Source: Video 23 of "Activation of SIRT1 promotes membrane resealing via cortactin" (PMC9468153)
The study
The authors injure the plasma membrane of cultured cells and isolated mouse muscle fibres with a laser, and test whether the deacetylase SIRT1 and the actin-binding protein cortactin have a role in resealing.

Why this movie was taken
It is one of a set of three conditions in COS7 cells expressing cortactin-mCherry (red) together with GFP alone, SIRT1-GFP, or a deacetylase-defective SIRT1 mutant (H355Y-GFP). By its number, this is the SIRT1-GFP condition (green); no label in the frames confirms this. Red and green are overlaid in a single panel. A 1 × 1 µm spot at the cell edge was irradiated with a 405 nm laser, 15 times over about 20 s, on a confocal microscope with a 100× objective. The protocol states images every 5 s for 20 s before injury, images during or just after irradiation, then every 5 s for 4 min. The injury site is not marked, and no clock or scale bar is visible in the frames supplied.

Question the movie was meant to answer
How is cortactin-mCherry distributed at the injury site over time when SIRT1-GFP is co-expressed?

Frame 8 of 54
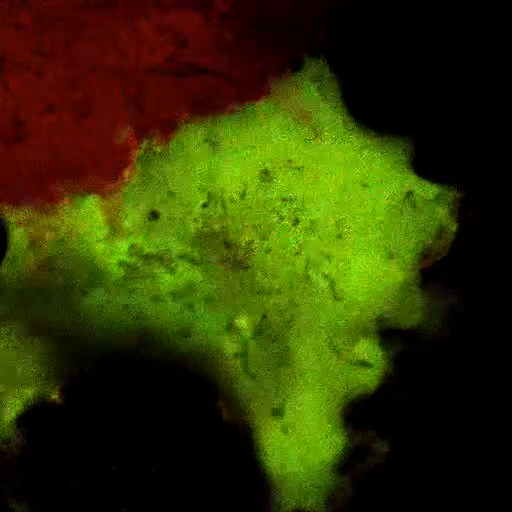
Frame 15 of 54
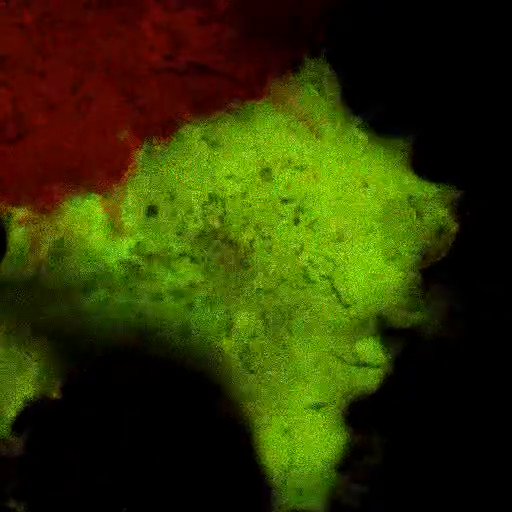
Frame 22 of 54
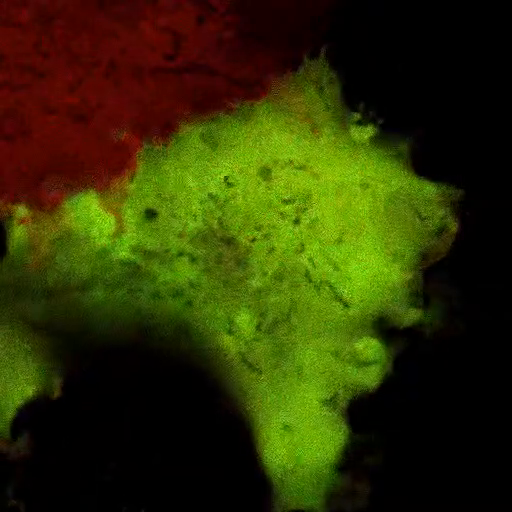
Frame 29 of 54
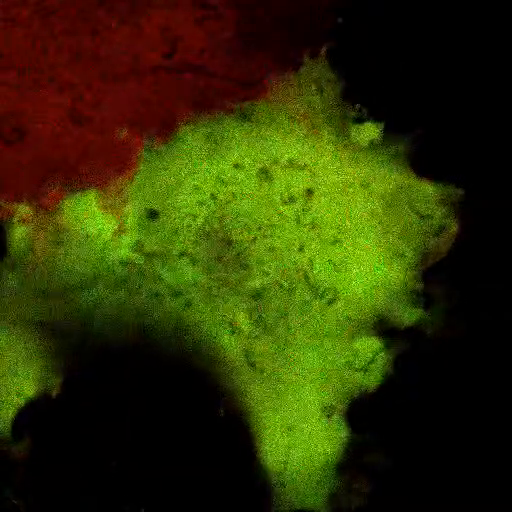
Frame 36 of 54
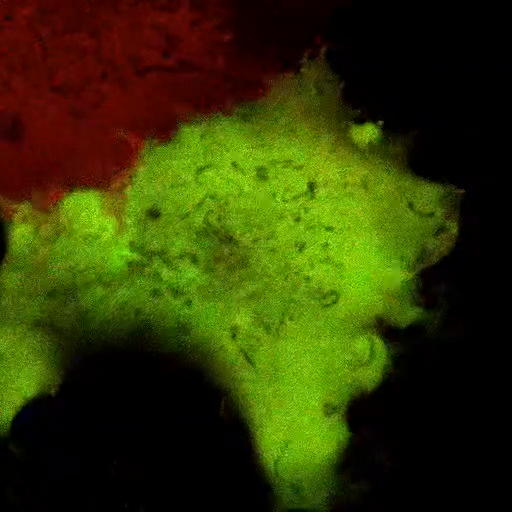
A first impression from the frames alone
A slowly built, non-retracting knob grows where the edge first dipped and ends as an isolated ball. Seen: the edge dips between frames 5 and 6, refills, grows a spiky projection by about frames 17-22, then rounds into a compact ball that stays bright to frame 54 while the lamella under it fades. Established: ordinary blebs usually expand in tens of seconds and retract within a minute or two. Inference: minutes of persistence, slow growth and late rounding fit a stalled bleb, a sealed wound cap or a vesicle pinching off better than a normal bleb cycle. The injury site is unmarked, so the link to repair is a guess.

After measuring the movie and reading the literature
Laser wound grows a lasting knob
In one laser-injured cell the wounded edge dims, refills and grows a small round knob that is still visible, though smaller and dimmer, at the end of the movie; the knob lies at the injury site marked in the paper's own figure, whose inset already shows it.

What cannot be tested comes first. This movie has no membrane, entry-dye, actin or ESCRT marker, no z-stack and no bleaching of the knob. Sealing, actin support and pinching-off are therefore inference.

The knob is real in this one cell. At a concave free edge the boundary slips about 3 px after frame 5, returns by frame 12, and pushes out to 14 px at frames 28-32. Red and green fall to 74% at frame 8 and reach 175% and 156% at frame 35; 0 of 5 other edge positions overshoot like this. Fine spikes at frames 17-30 give way to a rounder ball.

Some wording does not hold. The edge recedes to 6.5 px by frame 54, the thresholded area halves and the centre dims from 153 to 102, so 'non-retracting' and 'stays bright' are too strong. One neighbouring edge also dips about 2 px. Focus moves late: the lamella fades from 188 to 13 as the nucleus appears. 'Isolated' holds only in this section; the ball moves about 3 px in 23 frames, and a neck could be hidden.

The first reader could not place the injury. Fig. 5c can: rotated by 90 degrees, frames 5 and 24 match its panels by eye, and the knob sits in the dashed injury box with the inset's shape. The authors present it as cortactin accumulation, plot the dip and recovery (Fig. 5d, n=7), and in Fig. S5 show a small protrusion after actin accumulation in a wounded C2C12 cell.

A similar knob appears in 1 of 5 other movies, the resveratrol one. None is seen in the GFP and H355Y movies by eye. The DMSO and actin-GFP movies were viewed too dimly to count. One cell per condition cannot show that SIRT1 causes the knob.

A repair-associated cap or protrusion is favoured, with a stalled bleb the main rival. Specific cortactin enrichment is not clear: at frame 32 the knob's green/red ratio is lower than the body's (1.34 versus 1.42), but at frames 18 and 24 it is higher (1.50 versus 1.45; 1.46 versus 1.41). Its brightness matches the thick cell body, so thickness may explain much of the gain.

Protrusions that are extruded and shed from laser wounds are known with annexin and ESCRT-III markers (PMC13374510, PMC6491720). Only the change in shape after 120 s is not shown in what I read of the source. A neutral volume marker, z-stacks and bleaching would settle it. Low score: largely in the source paper.

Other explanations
1. Stalled bleb at weakened wound cortex (about 0.22). For: both proteins at cytosolic brightness, round late, shrinks after f32 as a slow retraction would. Against: starts with loss and refilling, slow growth over about 20 frames, ragged with spikes early. No marker separates it from a cap.
2. Pinched-off vesicle by f54 (about 0.1, can follow either reading, so not exclusive). For: round, isolated in the section, shrinking. Against: moves only about 3 px in 23 frames; a neck may be out of focus. Needs bleaching or z-stacks, not available.
3. Pure focus artefact (about 0.03). For: strong focus change and late shrinkage. Against: growth at f16-28 is before the strongest change, in both channels, and 0 of 5 other edge positions overshoot.
4. Spontaneous knob unrelated to injury (below 0.03). For: long-lived lobes exist at the lower right. Against: those are present before injury; Fig. 5c marks this site. Frequency of knobs on uninjured edges was not counted: the automatic search failed.

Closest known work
Nearest is PMC9468153 (source, opened): same cell and knob in Fig. 5c, and a protrusion after wounding in Fig. S5. Left as new: only the rounding, shrinkage and in-section isolation after 120 s. PMC13374510 (opened by passages): laser ablation, annexin plug, then extrusion and ESCRT-III-dependent release; same wound-then-protrusion order, but markers, electron microscopy and release are shown there and not here. PMC6491720 (opened by passages): laser injury, then excision and shedding of membrane protrusions with annexin A7 and ALG-2; release is not shown here. PMC6636100 (opened by passages): F-actin at HeLa laser wounds; no knob in the passages read. PMC10753850 (not opened, search abstract only): blebs and extracellular vesicles, general context.

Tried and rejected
Brightest-pixel knob finder locked onto the lamella and was discarded; replaced with fixed-centre discs, edge profiles and seeded segmentation. Whole-frame bump search returned many internal maxima, so knobs on uninjured edges were not counted. A mirror-image match to Fig. 5c failed; 90-degree rotation fits. Text of Supplementary Information 2 is empty. Control movies were judged by eye, not measured.

